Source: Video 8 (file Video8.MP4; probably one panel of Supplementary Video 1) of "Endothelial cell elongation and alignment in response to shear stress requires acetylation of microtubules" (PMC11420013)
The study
The authors culture human endothelial cells with or without laminar shear stress (20 dynes/cm2), perturb microtubules or their acetylation with drugs or gene knockout, and examine cell shape and alignment.

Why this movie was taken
It belongs to a set of live recordings used to choose drug doses and check microtubule behaviour. The cell was transfected with EB3-GFP (green), a marker of microtubule growth that also shows microtubule polarity. Supplementary Video 1 covers DMSO (control), taxol, nocodazole and colchicine, each without flow and after 48 h of laminar shear stress. From the file order this is probably colchicine (10 nM) with flow, but no label confirms this, and another treatment or an acetylation perturbation from Supplementary Video 2 is possible. The exact endothelial cell type is also not stated. Single panel, spinning disk confocal, one image every 2 s for 2 min (61 frames), denoised. Scale bar 20 µm.

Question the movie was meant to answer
Where is EB3-GFP in this cell, and does its signal move or change over two minutes under the condition filmed?

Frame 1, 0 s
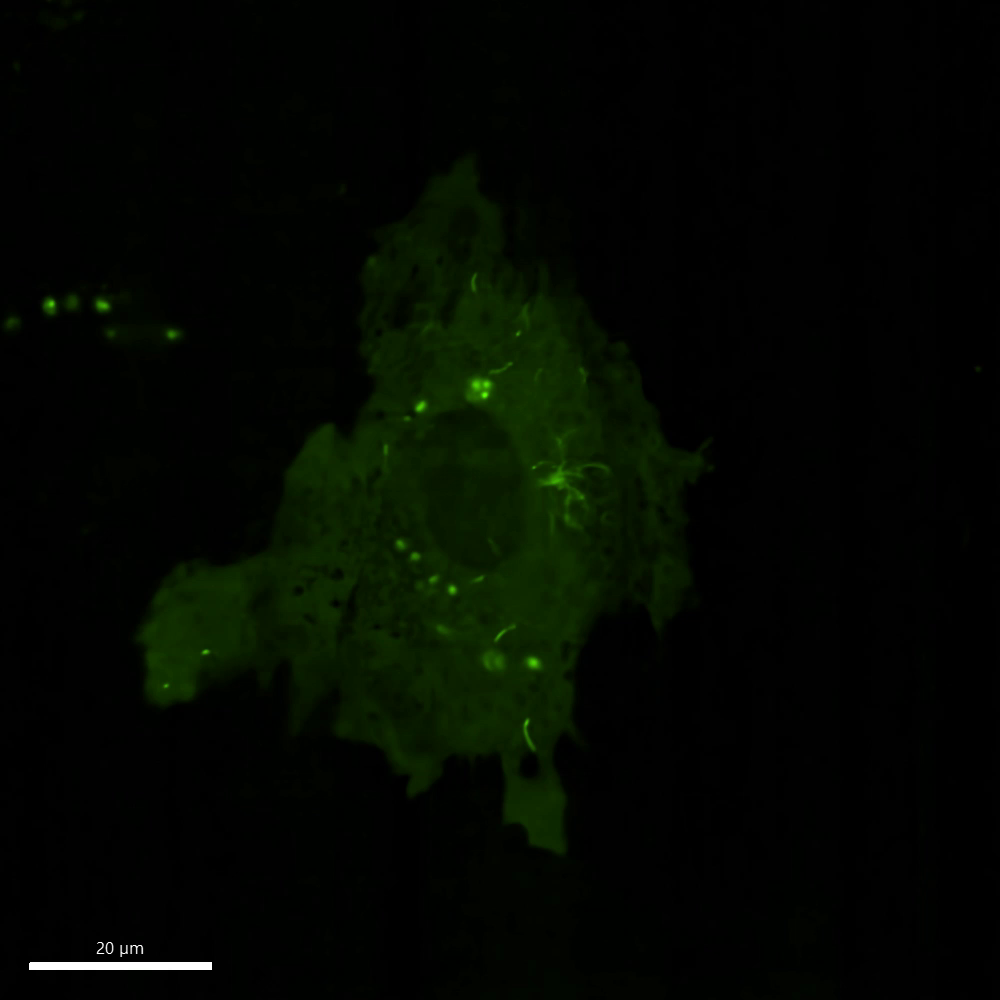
This endothelial cell's microtubule network appears reduced to a small remnant. Normally, microtubules grow from the centrosome and other nucleating sites such as the Golgi, with dynamic plus ends exploring the cytoplasm, and the array helps endothelial cells polarise and elongate under flow. EB3 binds the freshly added tubulin cap at growing ends, so the study's control cell under flow is filled with short comets that travel at about 0.35 µm/s. The experiment asks whether such growth persists under this treatment.

Here, most EB3-GFP is diffuse in the cytoplasm and about a third dimmer over the nucleus, as expected if few binding sites remain. Beside the nucleus, a small aster of curved arms, roughly 8 µm across, probably marks the centrosome with short surviving microtubules. Elsewhere, only isolated curved segments about 1.5–4 µm long carry EB3. Their length suggests that EB3 coats stretches of lattice rather than just the tips, perhaps because it is in excess over so little polymer. The round perinuclear bodies are more likely vesicles or aggregates than comets; similar puncta lie outside this cell, probably in unlabelled neighbours, so autofluorescence is possible.

The study's labelled composite identifies this cell as an aortic endothelial cell given colchicine and flow, which fits loss of polymer. The static colchicine cell and the nocodazole cell under flow nevertheless keep dense EB3-coated networks, so this is an extreme case. One frame cannot separate growing ends from static remnants. The cell is broad and lobed, and without a marked flow direction its alignment cannot be judged.

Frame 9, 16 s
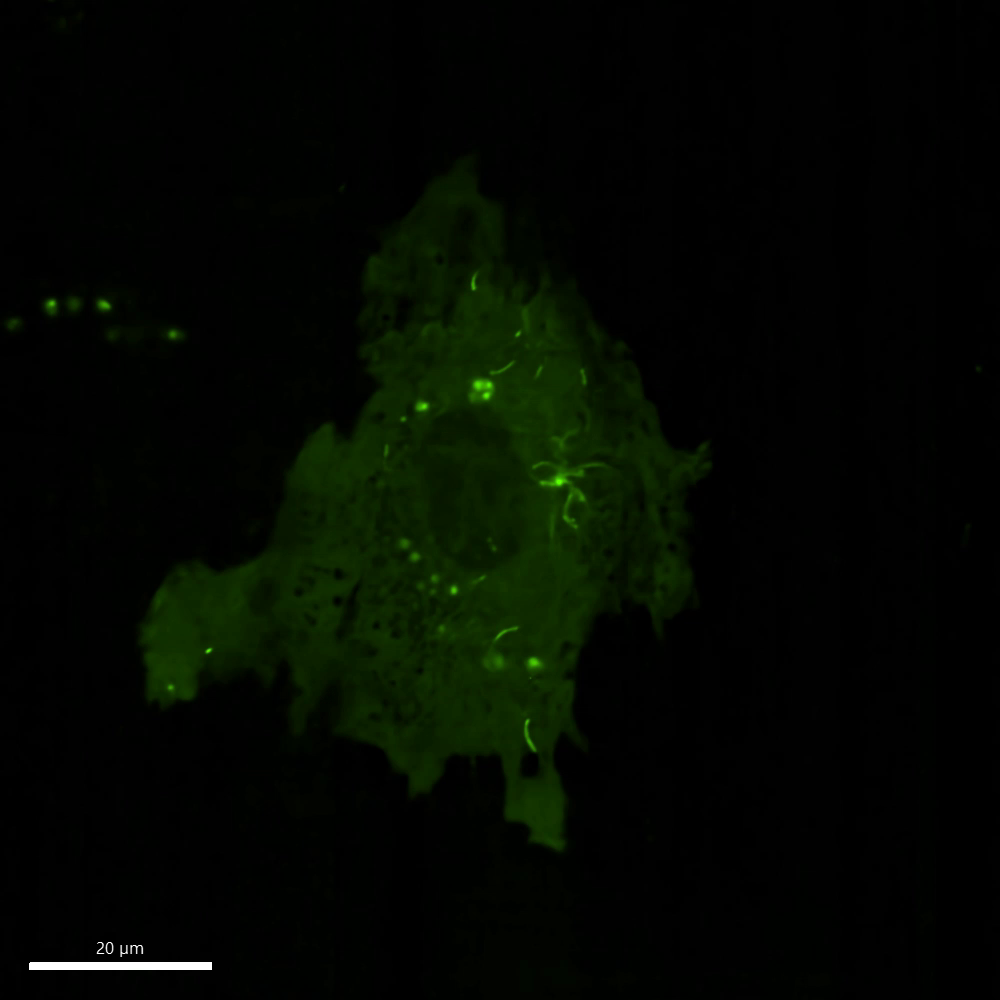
The surviving microtubules persist without sustained plus-end growth, so the array looks stalled. In untreated cells EB3 comets usually advance about 0.2–0.3 µm/s, which would carry them 3–5 µm over these 16 s. Here the isolated segments above and below the nucleus keep nearly the same position and length, shifting by about half a micrometre or less, and no stream of comets leaves the aster. This supports the earlier idea that EB3 marks stretches of lattice rather than moving caps, although slow growth or EB3 exchanging on and off the polymer would not show.

The aster is the most mobile part. Its hub stays anchored beside the nucleus while its arms bend: the arms on the side away from the nucleus curl into a loop by 8–10 s, then open into a hook. That is probably flexible, short microtubules being pushed by motors or cytoplasmic motion, though arms moving through the focal plane could contribute. The cell outline barely changes.

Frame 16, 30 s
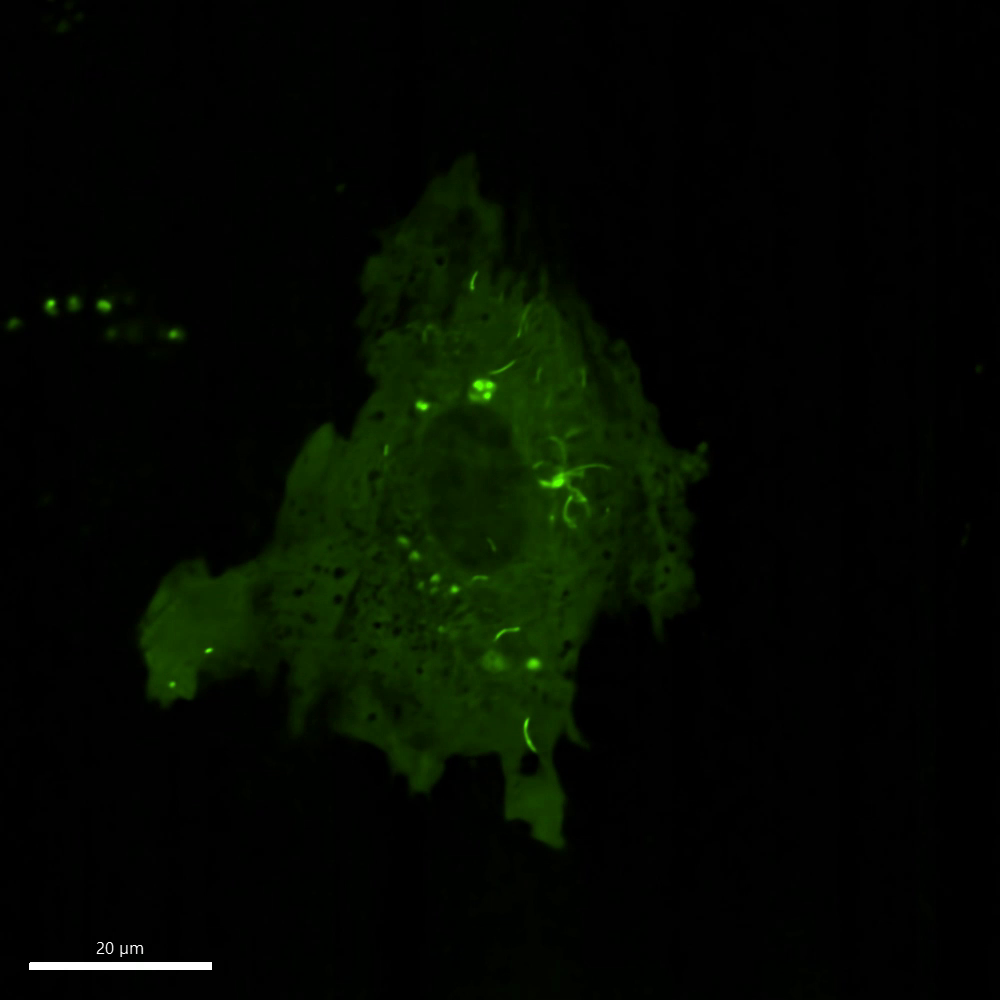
The surviving microtubules still flex more than they grow, although one isolated segment begins to lengthen. The aster's hub stays beside the nucleus and its longest arm, pointing away from the nucleus, ends at almost the same place after 14 s, when an untreated plus end would typically have advanced about 3–4 µm. Meanwhile the hooked arms below the hub again enclose a loop by 30 s, and an arm above it becomes an upward arch. This return to a looped shape favours repeated bending of anchored, flexible polymer, probably by motors or cytoplasmic forces, over steady elongation.

The short segment beneath the nucleus changes its tilt and curvature and extends from under 2 to about 2.3–2.6 µm, mainly after 20 s. Growth at well below comet speed could explain this, as could straightening into focus. The brighter isolated segments hold their places. Faint curved filaments become clearer above the aster, and two dots over the nucleus become a short line, while the whole cell brightens modestly. A slight change in focus or illumination could explain these together, so they do not establish new growth. The cell's outline shows no clear remodelling.

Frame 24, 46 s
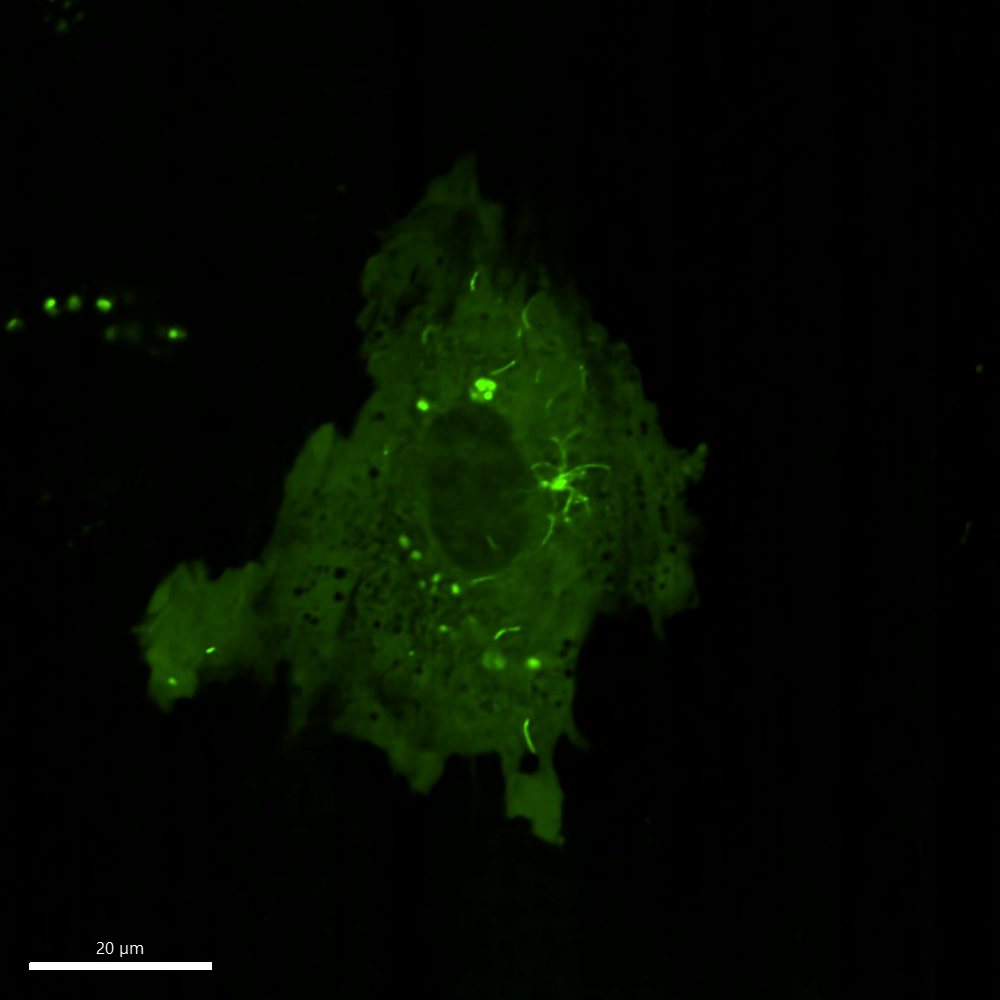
The remnant array continues to bend around its hub, but one filament leaves room for limited growth. The looped arms below the hub pull apart over the interval, and the upward arch joins its neighbour as a forked pair of arms. That fits flexible polymer under shifting motor or cytoplasmic forces. The longest arm still ends at the same place, so there is no sustained outward growth there.

Along the nuclear margin below the hub, an arm about 3 µm long becomes sharp by 38 s and remains. Faint lines of similar length lay there from the first frames, so an existing microtubule probably tilted into the focal plane. The segment beneath the nucleus goes on extending, from about 2.5 to 3.5 µm by 40–44 s, mostly at its hub-side end. That is roughly 0.05 µm/s, far below the control comets; slow growth or straightening into focus would explain it. "Stalled" may therefore be too absolute for every filament, but the brighter isolated segments still hold their places and no comet stream appears.

The cell edge starts to change. The narrow lower process has drawn in by more than 1 µm since the start and leaves a small EB3-positive nub at its tip, as a retracting edge does where it stays attached. The thin margin on the aster side spreads outward by roughly 1 µm.

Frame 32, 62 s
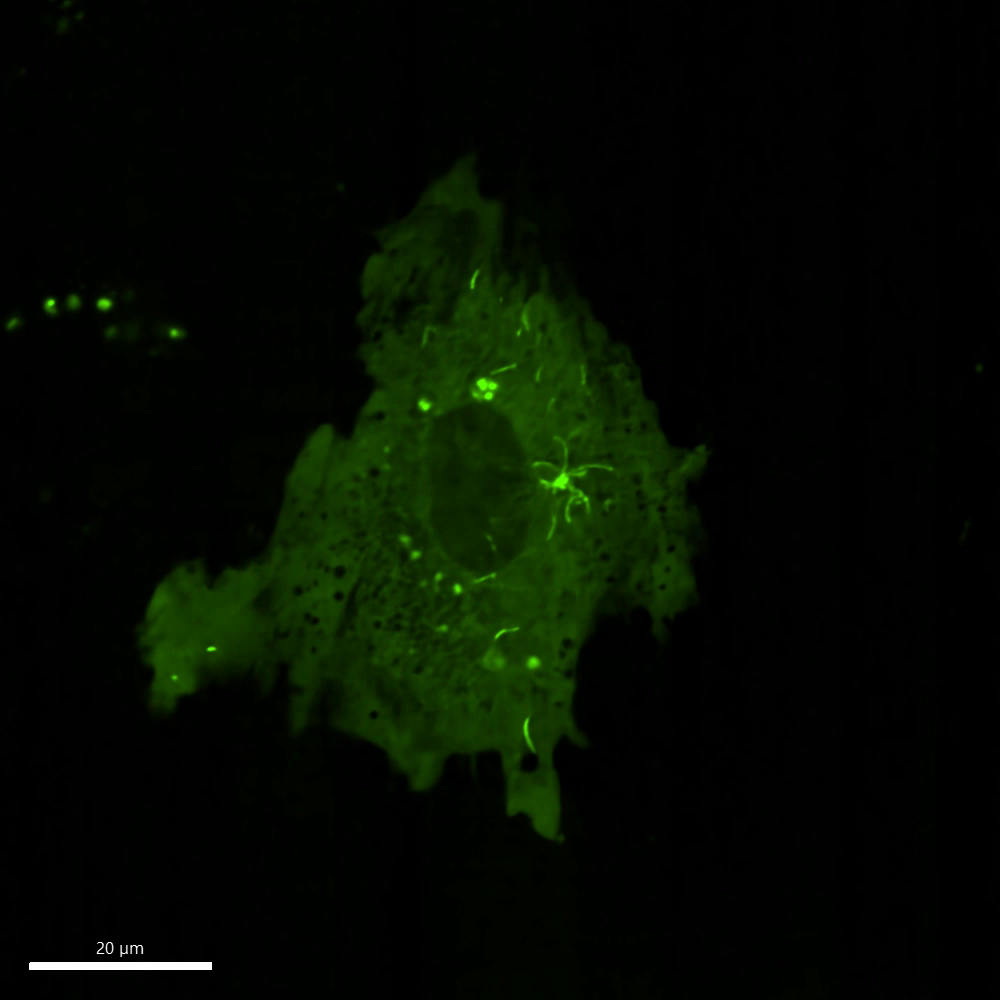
The surviving microtubules remain anchored and flexible, and the filament that seemed to grow has stopped. The segment beneath the nucleus stays near 3–3.5 µm, with its hub-side end back by about 0.3 µm at 62 s. Slow growth followed by a pause could explain this, as could a filament that finished straightening into focus. The arm along the nuclear margin swings slightly at its far end without lengthening.

At the hub, the upper arms keep their fork, one branch sharper than the other, while the arms below separate into small hooks. The longest arm still ends within about half a micrometre of its earlier position. Above the nucleus, a faint filament stays sharply bent, so curvature is not confined to the aster. The brighter isolated segments persist in place, suggesting stable remnants rather than polymer rapidly disassembling.

EB3 signal in the cytoplasm is now about 1.6 times its starting level, but the nucleus rises in proportion and puncta outside the cell brighten somewhat too. Focus or illumination therefore explains the rise better than EB3 released from microtubules. Over these 16 s the lower process barely retracts further.

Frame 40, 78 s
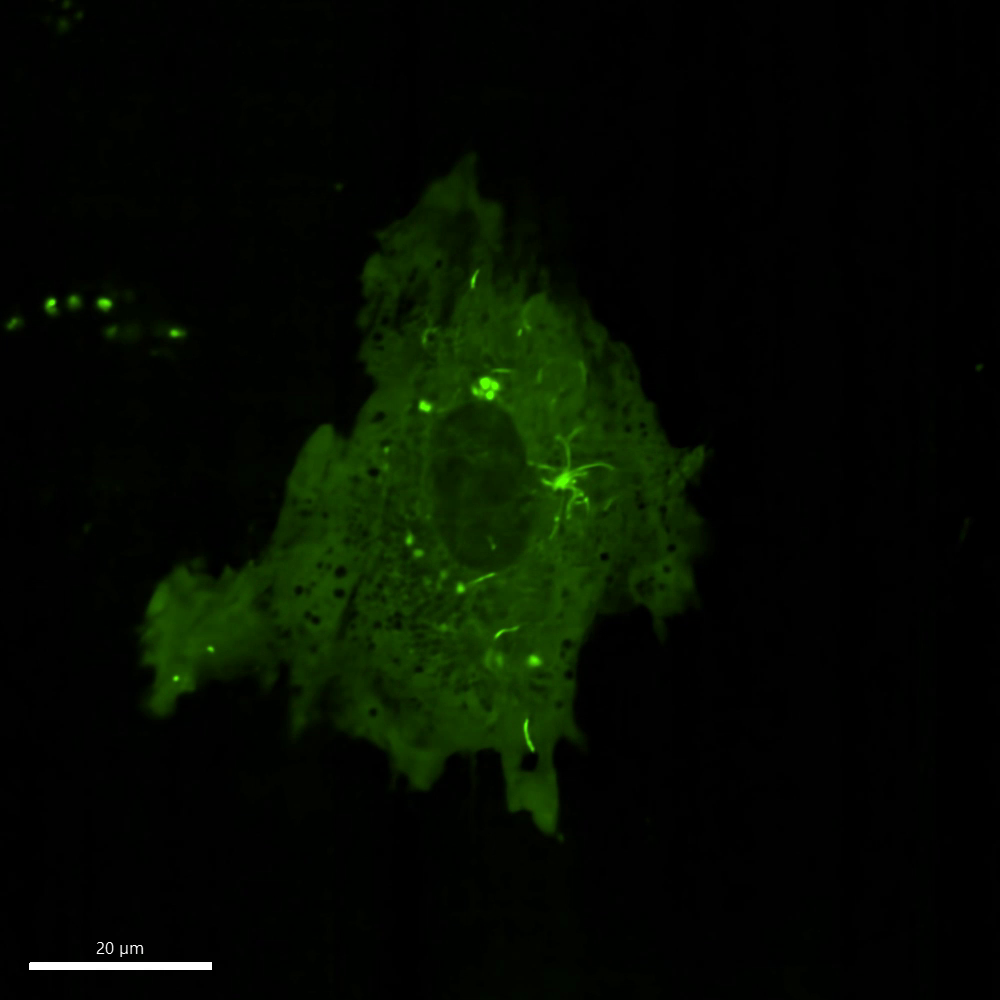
The remnant array still flexes around its hub, and the segment beneath the nucleus gives no further sign of growth. Its distinct stretch stays near 3 µm while a neighbouring round perinuclear body drifts about 0.3 µm toward it, until by 78 s a faint bridge joins them. The contact may be mere overlap rather than attachment to a vesicle. The nucleus, the hub and this body all shift slowly the same way, toward the aster-side edge, so they may be mechanically linked.

At the hub, the upper arm keeps its fork and the nucleus-facing arm straightens, while the longest arm stays near 6 µm, its tip moving little more than the hub. To the side of the lower arms, a dot sharpens into a segment of about 1–1.5 µm; this may be a filament tipping into focus. The filament next to the perinuclear cluster bends from straight to arched. Such bending without a link to the aster probably reflects local motor or cytoplasmic forces. The line over the nucleus partly fades, so its earlier appearance was not lasting growth. The brightest segments below and above the nucleus stay put, and no comet stream emerges.

Meanwhile the cell edge keeps remodelling. The thin aster-side margin advances nearly another micrometre, and on the opposite process a notch sets off a small bulging knob.

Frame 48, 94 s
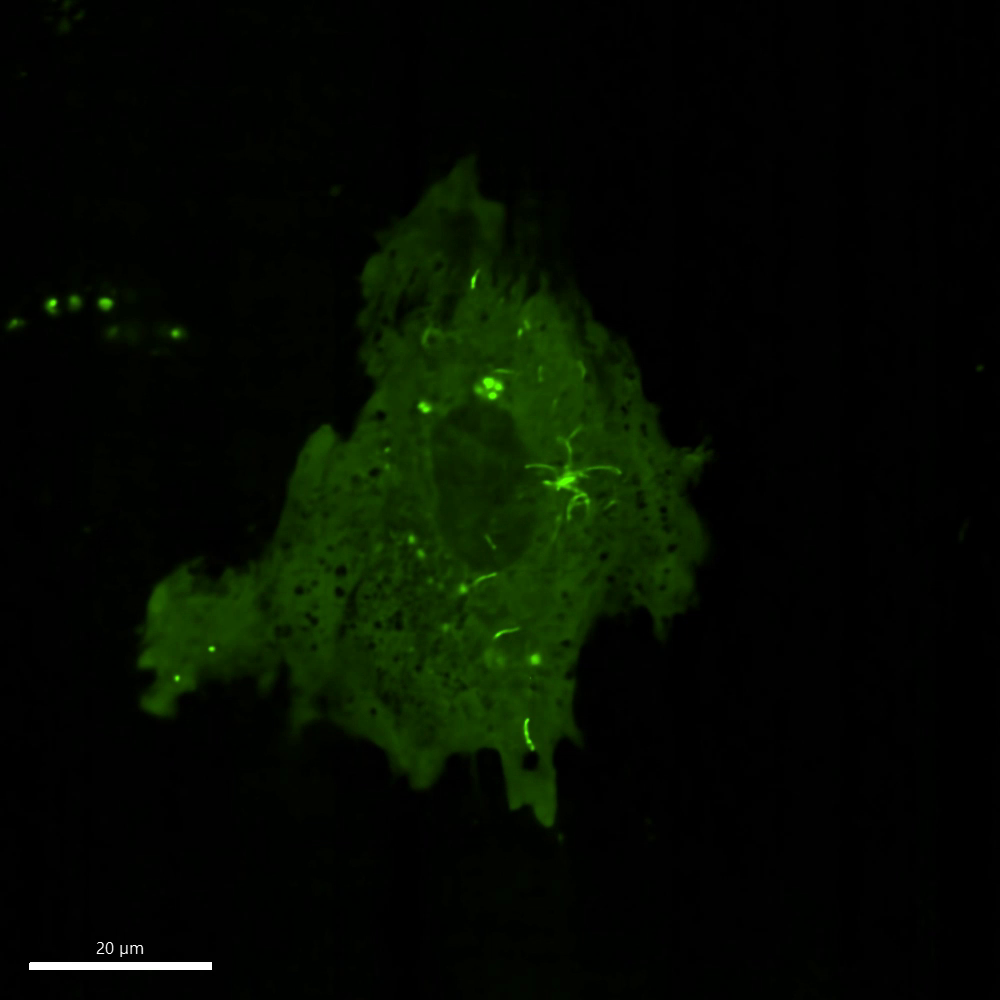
The remnant array keeps bending in place while the cell edge retracts at one point and advances at another. The lower process draws in by roughly another micrometre, pulling away from the nub left at its former tip, which stays fixed like a remaining attachment. The aster-side margin, earlier a thin veil, thickens and is now about 2 µm beyond its starting position. Contractile pulling and local protrusion probably drive these changes, but nothing here reports actin or myosin.

The segment beneath the nucleus loses its bridge to the round perinuclear body by about 86 s, leaving a distinct stretch near 2.5 µm with a gap. Its free end may have shortened, but tilting through the focal plane fits at least as well. The line over the nucleus likewise sharpens again to nearly 2 µm by 86 s, suggesting a filament moving in and out of focus rather than being rebuilt.

At the hub, the nucleus-facing arm bows and the arms below gather into hooks, while the arm along the nuclear margin largely fades. The longest arm lengthens by about half a micrometre, mostly after 88 s. Straightening or slow growth could explain that, but an untreated plus end would typically cover 3–5 µm over this interval. The side segment persists at about 1.5 µm, the brightest isolated segments keep their places, and still no comet stream appears.

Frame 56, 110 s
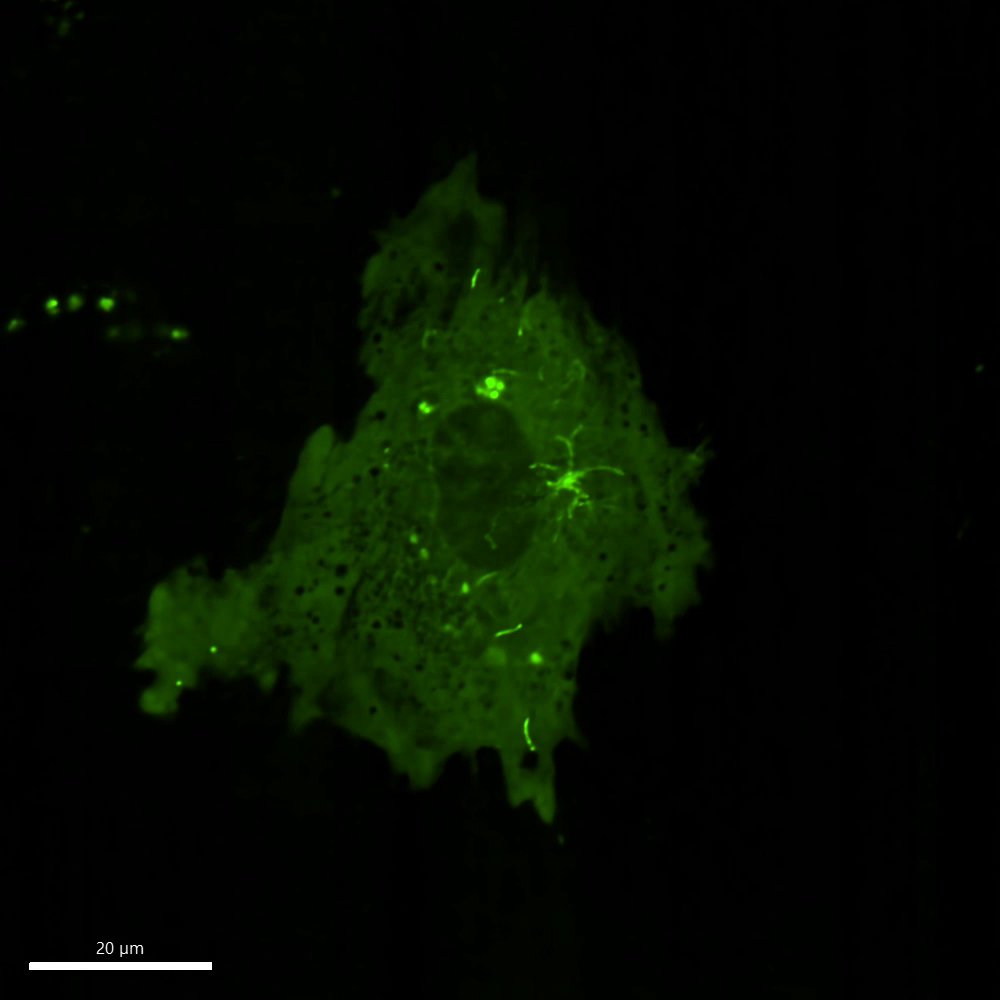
The surviving microtubules still bend around the hub, and the hint of outward growth in the longest arm does not continue. Its tip stays within about 0.3 µm over 16 s while the hub drifts about 0.2 µm the same way, so the arm does not lengthen, whereas an untreated plus end would typically advance 3–5 µm. The earlier half-micrometre gain therefore looks more like straightening than sustained growth.

The hooks below the hub open by about 100–102 s and become short, splayed branches, and the upper arm shows its fork again at 110 s after one branch dims. The segment beside them, whose slope had been steady, swings to a new slope between 102 and 108 s and then blurs. A faint filament above the aster curls into a near-loop by 104–108 s, and the line over the nucleus ends as a small hook. Bending at all these places again points to local motor or cytoplasmic forces acting on flexible polymer.

The segment beneath the nucleus stays near 2.5 µm, still separate from the round body. The brightest segment below it straightens without clearly lengthening, and no comet stream appears. The lower process retracts by about another half micrometre, while the advanced aster-side margin stops spreading evenly and becomes ruffled.

